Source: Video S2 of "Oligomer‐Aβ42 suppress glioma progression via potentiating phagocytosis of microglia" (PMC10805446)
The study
The authors examine amyloid beta in glioma, using patient tissue, mice implanted with glioma cells, and cultures. In culture they ask how oligomeric amyloid beta 42 (OAβ42) affects microglia and their behaviour towards glioma cells.

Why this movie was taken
It belongs to the live-cell co-culture assay. Mouse GL261 glioma cells carry GFP (green); mouse BV2 microglia are stained with CellTracker Red CMTPX (red). Overlap of the two colours appears yellow. The text places this movie in the OAβ42-treated group; the assay used 1 or 5 μM, and which applies here is not stated. Images came from an automated ImageXpress fluorescence microscope, with cultures followed for 10 h. The movie is a single two-colour panel of 25 frames, 512 by 512 pixels. No clock or scale bar is visible in the first and last frames; frame interval and the time span of this clip are not stated. The caption gives no further detail.

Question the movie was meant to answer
How do the red and green cells move, change shape and position themselves relative to each other over time?

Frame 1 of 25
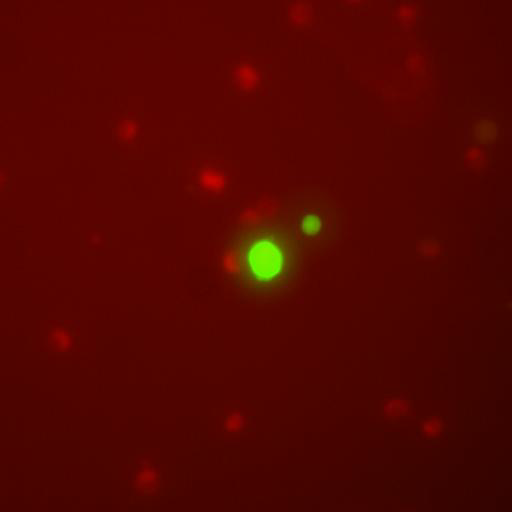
The system pairs GL261 glioma cells, which make GFP, with BV2 microglia, whose cytoplasm holds CMTPX, a dye that becomes trapped inside cells after loading. Microglia are the brain's resident phagocytes: they crawl by actin-driven protrusion, sample neighbouring cells through surface receptors, and engulf those that display "eat-me" signals, while tumour cells can restrain them with signals such as CD47. In other work, oligomeric amyloid beta binds microglial receptors including TREM2, CD36 and Toll-like receptors, altering their activation and phagocytosis. The experiment asks whether OAβ42-exposed microglia approach, contact or take up glioma cells.

At this point the microglia are mostly dispersed as single, compact cells without resolvable processes, probably because they are loosely spread, though soft focus could hide thin protrusions. One glioma cell is large, rounded and strongly GFP-positive, with a smaller, dimmer GFP-positive body nearby, perhaps a small cell or a fragment. One microglia lies close against the large glioma cell and two fainter ones sit just beyond it, so contact may already be possible, but GFP glare obscures the boundary. A faint body of mixed signal near another microglia, far from this group, could be a dim or out-of-focus glioma cell. Nothing yet establishes engulfment; proximity could simply reflect where the cells settled.

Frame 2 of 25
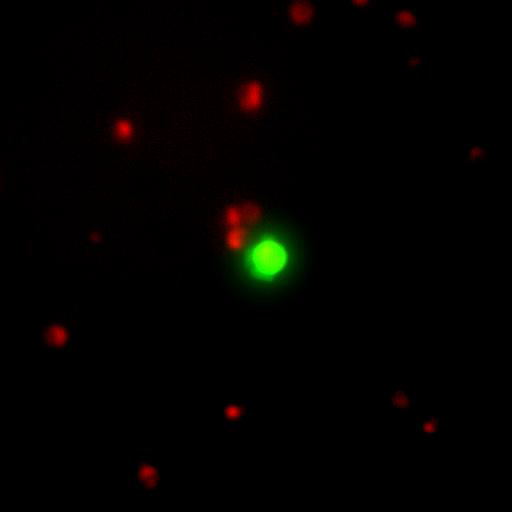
The microglia nearest the large glioma cell have regrouped into a tight cluster at its edge, while most distant microglia have barely moved. Three CMTPX-labelled bodies now touch one another, and the lowest abuts the GFP halo. The bright microglia that lay apart from this group has left its place and may have crawled or drifted in, while the one flanking the glioma cell seems to have shifted along its margin. Four nearby cells have become three visible bodies, so identities are uncertain and one may be hidden by overlap or glare. Such gathering could reflect attraction to glioma-derived cues or microglia adhering to each other, and one interval cannot separate these.

The glioma cell stays round and strongly GFP-positive, with a slight, dim bulge on the side away from the cluster, of uncertain meaning; it probably retains an intact membrane. The smaller GFP-positive body has gone; it may have drifted away or been taken up, but no microglia shows clear GFP inside. The distant mixed-signal body is also missing, though the sharply lowered background could hide faint objects.

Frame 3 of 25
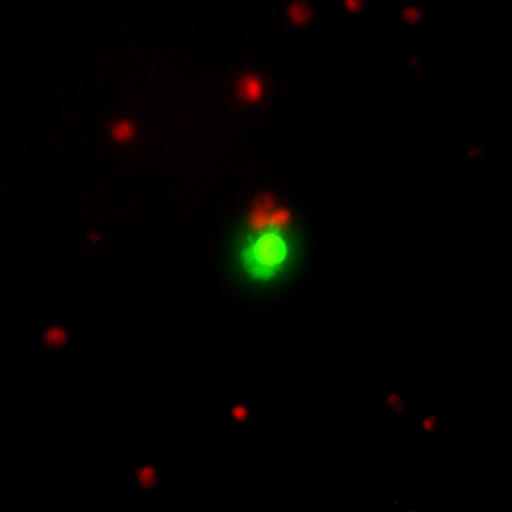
The glioma cell is beginning to spread on the substrate, while the microglial cluster stays with it and shifts around its margin. A broad, lobed, dimmer GFP-positive skirt now extends from the side facing away from the microglia, with a fine spike beside it. This is probably an actin-driven lamella, thin and so holding less GFP than the still-rounded body, and the bulge in frame 2 was probably its first sign. Blebbing, or a second GFP-positive cell partly beneath, remains possible.

The three CMTPX-labelled bodies stay packed together but are rearranged, and two now face the glioma cell across a short GFP-positive bridge. That may be a glioma protrusion making contact, though glare could fill the gap. Because distant microglia barely move, the cluster's shift is local, through crawling, adhesion to the glioma cell, or both. The round body remains bright, and no engulfment is evident.

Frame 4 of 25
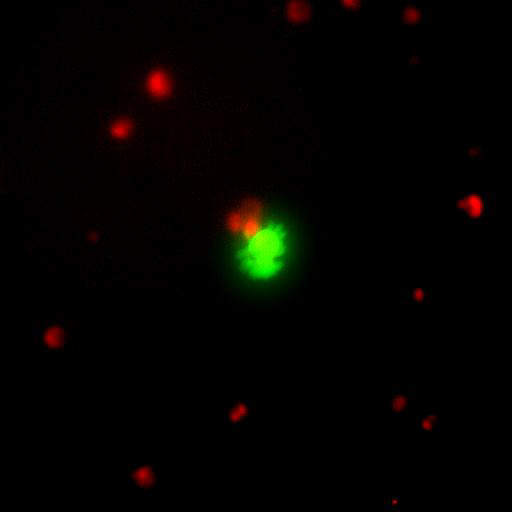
The glioma cell is spreading further, while its microglial neighbours keep contact as they shift around its margin. A ragged, spiky GFP-positive fringe now extends along the side facing away from the cluster and up to where the bridge lay, so that bridge was probably part of this advancing edge. Actin-driven protrusion fits better than apoptotic blebbing, although the brighter lower lobe and the notch beside it still allow a second glioma cell.

One CMTPX-labelled microglia now presses against the glioma body. Its mixed signal could be overlap or GFP glare, so uptake is not shown.

Farther away, one rounded microglia has apparently jumped several cell widths, away from the glioma cell and toward another microglia, unless it left and a different cell settled there; two others have appeared on the opposite side. Some are probably loosely attached, drifting or settling, so drift could also explain the gathering beside the tumour cell in frame 2. Another microglia has become two-lobed, perhaps by changing shape or through two cells touching.

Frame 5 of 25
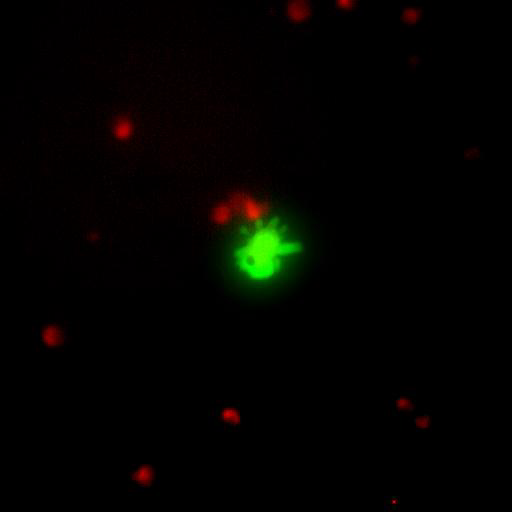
The glioma cell has moved from ruffled spreading to extending discrete processes. One long, blunt process projects sideways, while several short fingers point toward the microglia, with at least one tip reaching the nearest CMTPX-labelled body. Actin bundles probably drive these fingers as they probe for adhesion; whether they respond to the microglia is unclear, since the longest does not point at them. The notch has largely filled, favouring one spreading cell over two. A round GFP-poor hole in the lower lobe may be a vacuole, a macropinosome or a gap between folds of lamella.

The microglia have loosened into an arc and the one pressed against the glioma body has moved off it, losing most of its mixed signal, so that signal was overlap or glare rather than uptake. Contact therefore looks reversible.

The microglia that jumped in frame 4 and the two that appeared then have all gone, supporting drift of loosely attached cells, while the two-lobed microglia has become compact and curved.

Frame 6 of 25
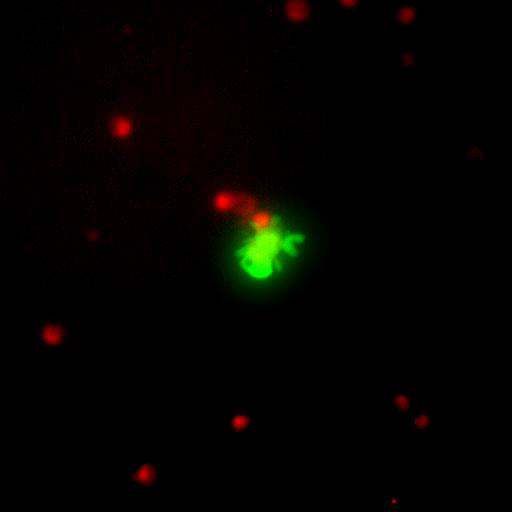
The glioma cell is remodelling its protrusions rather than steadily enlarging its footprint. Its long sideways process has become a fork joined to the body by a narrow neck, and a short finger has appeared below it. Branching and retraction of an actin-rich process would explain this, as the cell tests adhesions and keeps only some; the thin neck also leaves room for a fragment beginning to detach.

One CMTPX-labelled microglia has moved back against the glioma cell, now compact and sitting where several fingers had pointed. Those fingers have retracted or lie hidden beneath it, and one remains beside it. Contact is thus renewed after loosening, but the mixed signal again fits overlap, and no GFP-positive piece is resolved inside the microglia. Its two partners still trail outward as a chain, so the group stays loosely linked.

The GFP-poor hole persists, which favours a stable vacuole or fold over a passing ruffle. Among distant microglia, the curved one has rounded up and shifted slightly; most others barely move.

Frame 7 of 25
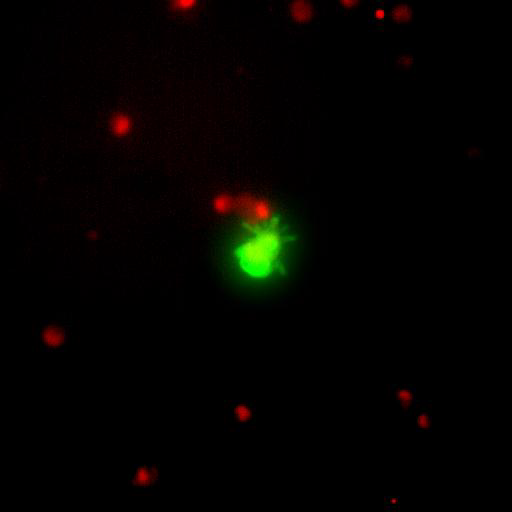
The glioma cell has withdrawn its thick forked process and now probes with slender spikes, most of them fanned toward the microglia. A thin spike remains near the fork's former site, and no free GFP-positive piece lies nearby, so retraction is likelier than the detachment I considered. The spikes are probably actin-bundle protrusions or retraction fibres left as the margin pulls back; their direction alone does not show attraction to microglia. The GFP-poor hole is no longer visible, but the lobe over its site is now so bright that a thicker layer of cytoplasm could be masking it, so closure of a transient macropinosome cannot be told from a hidden vacuole or fold.

The nearest microglia has backed off slightly and lost some mixed signal, again favouring overlap over uptake. It now sits against its dim partner, with glioma spikes reaching toward both, so fine contact may persist as the cell bodies separate.

Among distant microglia, one has grown a dim tail and another a side lobe, suggesting local protrusion without directed travel. Two bodies newly visible at the far edge probably drifted or settled in.

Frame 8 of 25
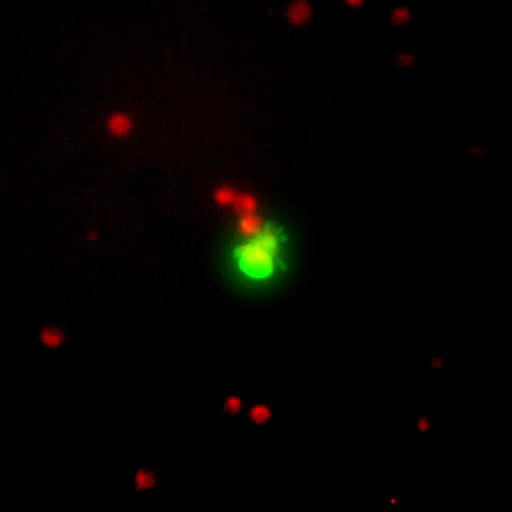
One microglia has renewed contact with the glioma cell, pressing against its shoulder while two others trail behind as a bent chain. The nearest microglia may have slid along the margin, or its dim partner may have taken its place; their changed brightness leaves identities uncertain. Its mixed signal again fits overlap, without a resolved GFP-positive inclusion.

The glioma cell has shortened its spikes to blunt stubs on the side away from this contact, while the spike formerly beneath it is retracted or covered. This is probably continuing protrusion turnover; the round body remains bright. CMTPX signal within the glioma outline has risen by about 40%, against about 15% in anchored microglia, and sits in the upper and central body but not in the GFP-rich lower rim. GFP glare has not risen, so bleed-through from GFP explains this poorly; a hidden microglia above or below, or CMTPX-labelled material entering the glioma cell, fits better.

Elsewhere, one microglia has become a separated pair. Arrival of a drifting cell is likelier than division, since neither looks halved and the tailed microglia has left its place.

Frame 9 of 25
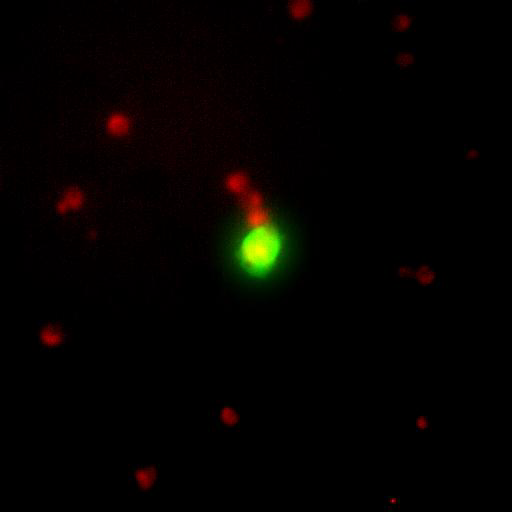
The glioma cell has pulled in nearly all its protrusions and rounded into a smooth oval, leaving only a dim GFP-positive skirt on the side away from the microglia. Actomyosin contraction after loss of adhesion is the likely cause. Mitotic rounding or early injury is also possible, but the smooth, bright, unblebbed body does not point to death, and a focal shift could hide thin spikes. A GFP-poor hole is visible again in this skirt, near its site in frames 5–6, so a persistent vacuole or fold masked by brighter cytoplasm is plausible.

The microglia keep their hold through this collapse. Their bent chain has straightened, with one end against the glioma cell and the other extending outward, so this attachment does not depend on the glioma cell's long fingers.

Mixed signal is now strongest within the glioma body. CMTPX there is more than twice what it was when the cell was equally round in frame 2, with similar GFP glare, so a thicker cell leaking GFP into that channel is an unlikely cause. A microglia above or below, or transfer of CMTPX-labelled material, is likelier; uptake is not shown.

Elsewhere, one member of the recent pair has gone, and two-lobed or paired bodies have appeared at two distant sites, supporting drift and mutual adhesion of loose microglia over division.

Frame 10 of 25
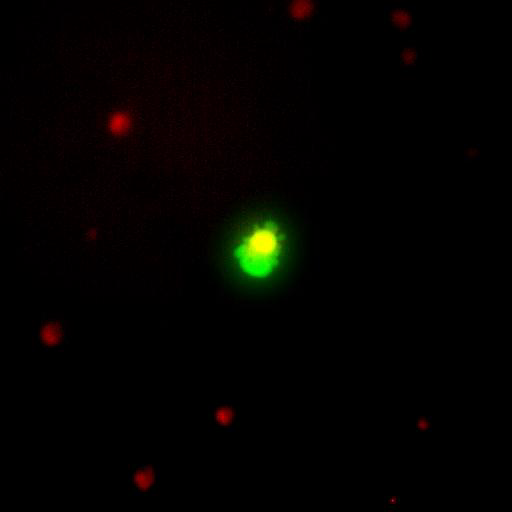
The glioma cell has abandoned its smooth, rounded state and is protruding again, with short GFP-positive knobs and spikes around its upper end and a broad lobe below. So brief a rounding fits a contraction and re-spreading cycle better than mitosis, though the knobs could also be blebs of a stressed cell.

The microglial chain has vanished from its margin. The summed CMTPX signal over the glioma cell has hardly changed, so the chain was probably not absorbed here, although the brightest signal is clipped; the paired bodies at both distant sites have gone too, so detachment and drift of loosely held cells is likelier. The firm hold I inferred in frame 9 was therefore only temporary.

Mixed signal, diffuse before, is now a compact, sharply bounded disc about the size of a microglia. With its total so steady, this is most simply the CMTPX-labelled material already there being gathered together, perhaps a hidden microglia rounding up above, below or within the glioma cell. Newly arriving material remains possible. The equally GFP-bright lower lobe has little CMTPX, which argues against bleed-through. Engulfment in either direction cannot be told from overlap in this flat view, and the GFP-positive lobe outside the disc shows that the glioma cell has not been fully enclosed.

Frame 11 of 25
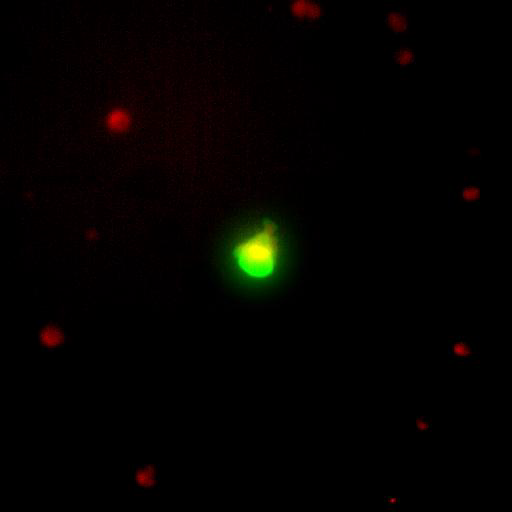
The CMTPX-labelled material over, under or within the glioma cell has changed from a disc into a spread shape. It has shifted toward the GFP-rich lobe and flattened into a cap, with a dimmer sheet tapering into a thin tail whose shaft is relatively rich in CMTPX and whose tip is GFP-positive. The brightest GFP lobe, by contrast, has almost no CMTPX. Bleed-through, which should follow GFP, therefore remains a poor explanation.

A microglia spreading by actin-driven protrusion on the tumour cell would produce this shape, and could be adhering or attempting a phagocytic cup. The glioma cell crawling partly over a microglia, or reshaping around one it has taken in, is also possible, and the tail's GFP-positive tip suggests that it includes glioma membrane. The glioma knobs and spikes have retracted or merged into the sheet, but its lower lobe stays smooth, bright and uncovered, so engulfment of the glioma cell is not complete.

Among distant microglia, one has vanished, two have appeared at the far side and one is now paired, again suggesting drift of loosely held cells.

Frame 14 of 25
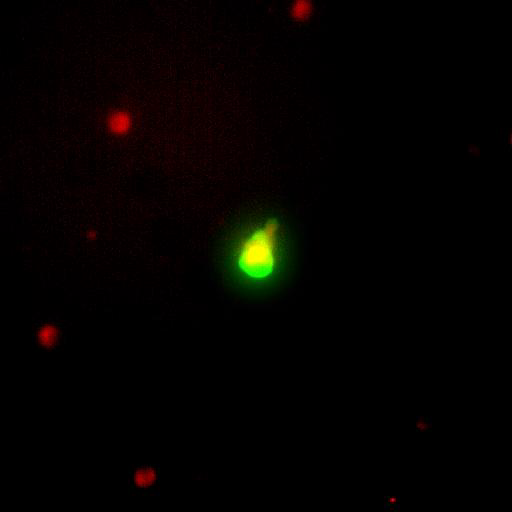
The glioma cell and the CMTPX-labelled material over, under or within it remain together while the glioma cell keeps turning over its protrusions. A GFP-positive side knob lengthened and a second finger rose beside the tail, then both withdrew, leaving a smoother, pear-shaped body. This reversible probing suggests a living glioma cell with working actin, not one sealed inside a phagosome.

The mixed-signal cap has become rounder and reaches further into the lower lobe, leaving a GFP-rich crescent. A microglia may be advancing across the tumour cell, but rounding of either cell could deepen the overlap, and complete uptake remains unproven. The tail persists with its GFP-positive tip beyond a CMTPX-richer shaft, so it probably still includes glioma membrane.

A blurred microglia briefly appeared near the glioma cell and left without joining it. Several distant microglia also disappeared, while the better-anchored ones barely moved, so drift still explains most arrivals and losses.

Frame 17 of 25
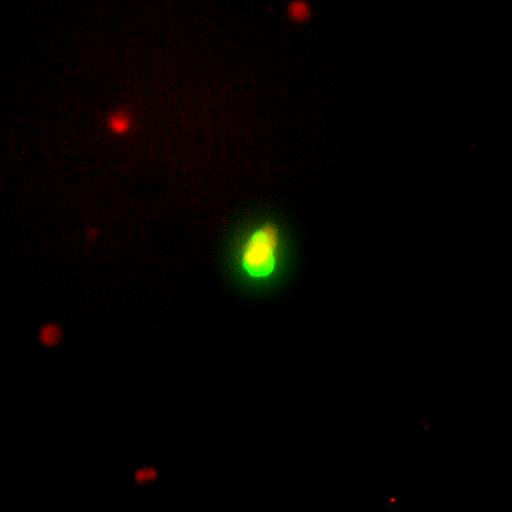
The glioma cell and its associated CMTPX-labelled material are drawing into a more compact unit, with no sign that uptake is advancing. The tail first broadened at its base, then shortened into a blunt, CMTPX-rich lobe against the upper glioma body. Actomyosin retraction of a shared protrusion, or a microglia pulling its body in along that flank, could produce this; the loss of the GFP-positive tip suggests that glioma membrane withdrew too.

A GFP-rich knob has re-emerged beside this lobe, so GFP-rich glioma regions now lie both above and below the mixed zone. The lower crescent also persists, weakening my frame 14 suggestion that a microglia was advancing across it. Sustained adhesion or a stalled phagocytic cup remains possible, as does glioma spreading over a microglia.

Elsewhere, one microglia, already two-lobed in frame 14, has narrowed into a dumbbell while turning, through shape change, two touching cells or possibly division. A bright microglia entered at the far edge and left again, while most others stayed put.

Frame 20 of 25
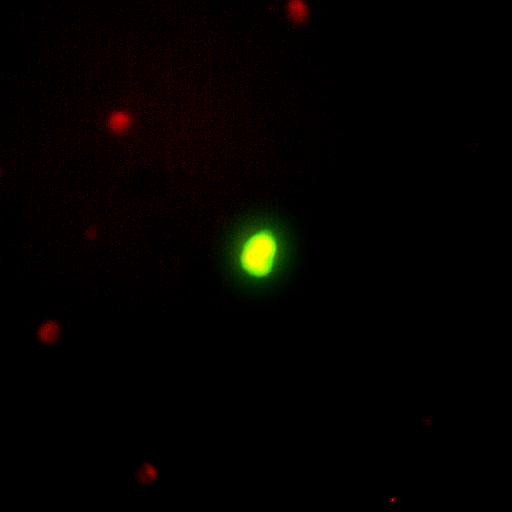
The glioma cell and its associated CMTPX-labelled material have contracted into one smooth, compact oval. The CMTPX-rich lobe and GFP-rich knob merged first, then mixed signal filled the lower crescent, leaving only a thin GFP-positive rim. Actomyosin contraction probably drew in the protrusions and stacked the labels more completely.

If a microglia had enclosed the glioma cell, CMTPX should extend outside GFP, but here GFP borders the mixed zone, although glare could widen that rim. CMTPX-labelled material beneath, above or within the glioma outline fits, as does dye transfer; in other work tumour cells can engulf leukocytes, preferentially dying ones (PMC8325834). CMTPX signal is about three and a half times that of the rounded cell in frame 2 with no rise in GFP glare, so thickness and bleed-through cannot explain it. Uptake in either direction remains unproven.

Elsewhere, the dumbbell microglia turned and its two lobes became distinct in frame 19, then one faded to a dim round body with the brighter lobe against it, favouring two overlapping or partly detached cells, though division is not excluded. Two microglia appeared briefly at opposite edges and left, and faint CMTPX-positive specks lay beside the glioma cell in frame 19, while the anchored microglia stayed put.

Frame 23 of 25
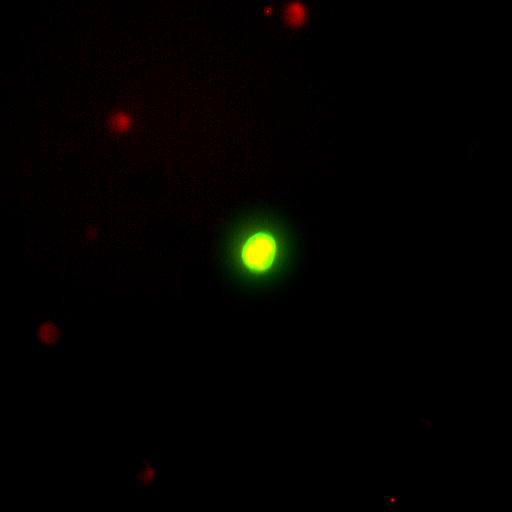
The glioma cell and its associated CMTPX-labelled material stay contracted as one unit, interrupted by a brief burst of surface activity. The oval first held its shape, then small GFP-rich knobs rose along its upper and outer margins, and these have since withdrawn, leaving a smaller, rounder, smooth body. Such quick reversal fits short actin protrusions or blebs pushed out by cortical contraction, so the glioma cell probably still has a working cortex, although stress blebbing or mitotic rounding is possible.

During the burst, the mixed zone reached the margin opposite the knobs and was relatively CMTPX-rich there, while the knobs held mainly GFP. That asymmetry fits a discrete CMTPX-labelled body, such as a microglia, better than dye spread evenly through the glioma cytoplasm. GFP again borders the whole mixed zone, so microglial enclosure of the glioma cell remains unsupported.

The distant microglia stay anchored, with no directed approach. The former dumbbell lost about half of its CMTPX signal, more than the roughly 30% fall in two other anchored microglia, so dye loss or decline of that cell may add to a shared focus or illumination change. A tiny CMTPX-positive speck beside one microglia is probably debris or a fragment.

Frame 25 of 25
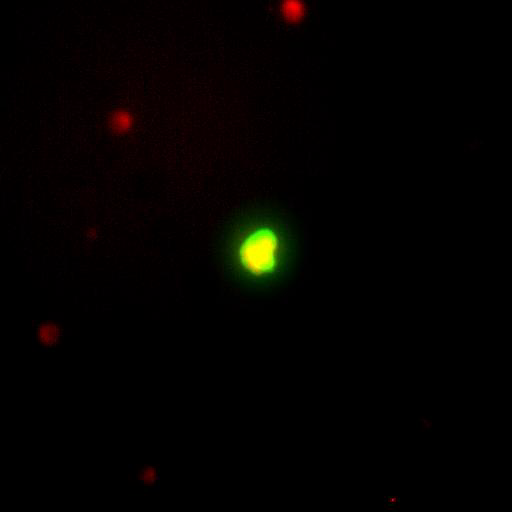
The glioma cell has broken out of its contracted state again, first pushing up a GFP-rich lobe, then folding inward along one flank, so it ends kidney-shaped. Renewed cortical contraction and protrusion probably drive this; the repeated reshaping and strong GFP argue for a living, intact cell, although blebbing under stress is possible.

The mixed zone meanwhile shifted away from the new lobe, and CMTPX-rich signal now reaches the opposite lower margin, where it slightly exceeds GFP but does not clearly extend beyond the glioma outline. This recurrence supports a discrete CMTPX-labelled body lying off-centre over, under or inside the glioma cell. Partial microglial wrapping is still not demonstrated.

The distant microglia remain anchored and compact, one having rounded up slightly. The clip ends with prolonged association around one glioma cell, but neither completed engulfment nor glioma death is shown, and without untreated cells it cannot reveal what OAβ42 changed.

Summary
BV2 microglia bind and probe neighbouring cells through surface receptors and actin-driven movement, while the GL261 glioma cell builds and retracts its own protrusions. Times are frame numbers, because the interval is unknown. In frames 1–2, microglia beside one rounded, GFP-rich glioma cell regrouped at its margin. The glioma cell spread in frames 3–4 and extended fingers in frames 5–7, while microglia repeatedly touched it and backed off. By frame 9 it had rounded, with a chain of three microglia attached, and CMTPX signal over its body was already rising; by frame 10 the chain had gone, probably through detachment, because summed CMTPX over the glioma cell did not increase. A compact zone of mixed GFP and CMTPX signal then stayed with the glioma cell to the end, under a tail in frames 11–14, in a contracted oval in frame 20 and in a kidney-shaped cell in frame 25. Repeated reshaping and retained GFP suggest that the glioma cell remained alive. Distant microglia showed no directed approach, and many disappeared.

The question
The movie answers this partly. Microglial contact with the glioma cell was repeated and reversible (frames 2–9), and the microglia were linked into a cluster, arc or chain. Most distant microglia stayed compact and nearly still, or appeared and vanished as if drifting. The glioma cell changed shape most, alternating between spread, spiky and rounded forms (frames 3–10 and 23–25). From frame 10, CMTPX and GFP overlapped persistently. Bleed-through from GFP is an unlikely main cause, since CMTPX signal rose about three and a half times between the rounded states of frames 2 and 20 without more GFP glare. A flat view still cannot tell a microglia above or below from one inside, partial enclosure of either cell, or dye transfer. Engulfment is therefore not shown. One glioma cell without an identified untreated comparison cannot reveal the effect of OAβ42.

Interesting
1. The glioma body gained CMTPX signal while three microglia were still visible outside it (frames 8–9). This could mean a fourth, hidden microglia, dye or membrane transfer, or glioma uptake of microglial material; rising autofluorescence is also possible. In the paper's other movie, whose treatment is not stated here, a glioma cell beside a microglia gained only faint signal of this kind. Confidence is high that signal rose and low in its cause. Single-label controls, confocal stacks and a genetically encoded microglial marker would separate these.

2. The glioma cell rounded and re-spread without settling. It may adhere weakly, be contractile under stress, or respond to contact. Confidence is high for the cycling and low for its cause. Glioma cells alone, with and without OAβ42, plus myosin inhibition and a viability dye, would test this.

3. Readily visible microglia became fewer, from about fourteen in frame 2 to four in frame 25, and some survivors dimmed. CMTPX-labelled bodies also fell by about half in the other movie, so the loss need not be peculiar to this well. Detachment, death, dye loss or bleaching could explain it. Confidence is fairly high for the loss, though focus may contribute, and low for OAβ42 toxicity. Death reporters, brightfield imaging and untreated, dye-loaded microglia would help.

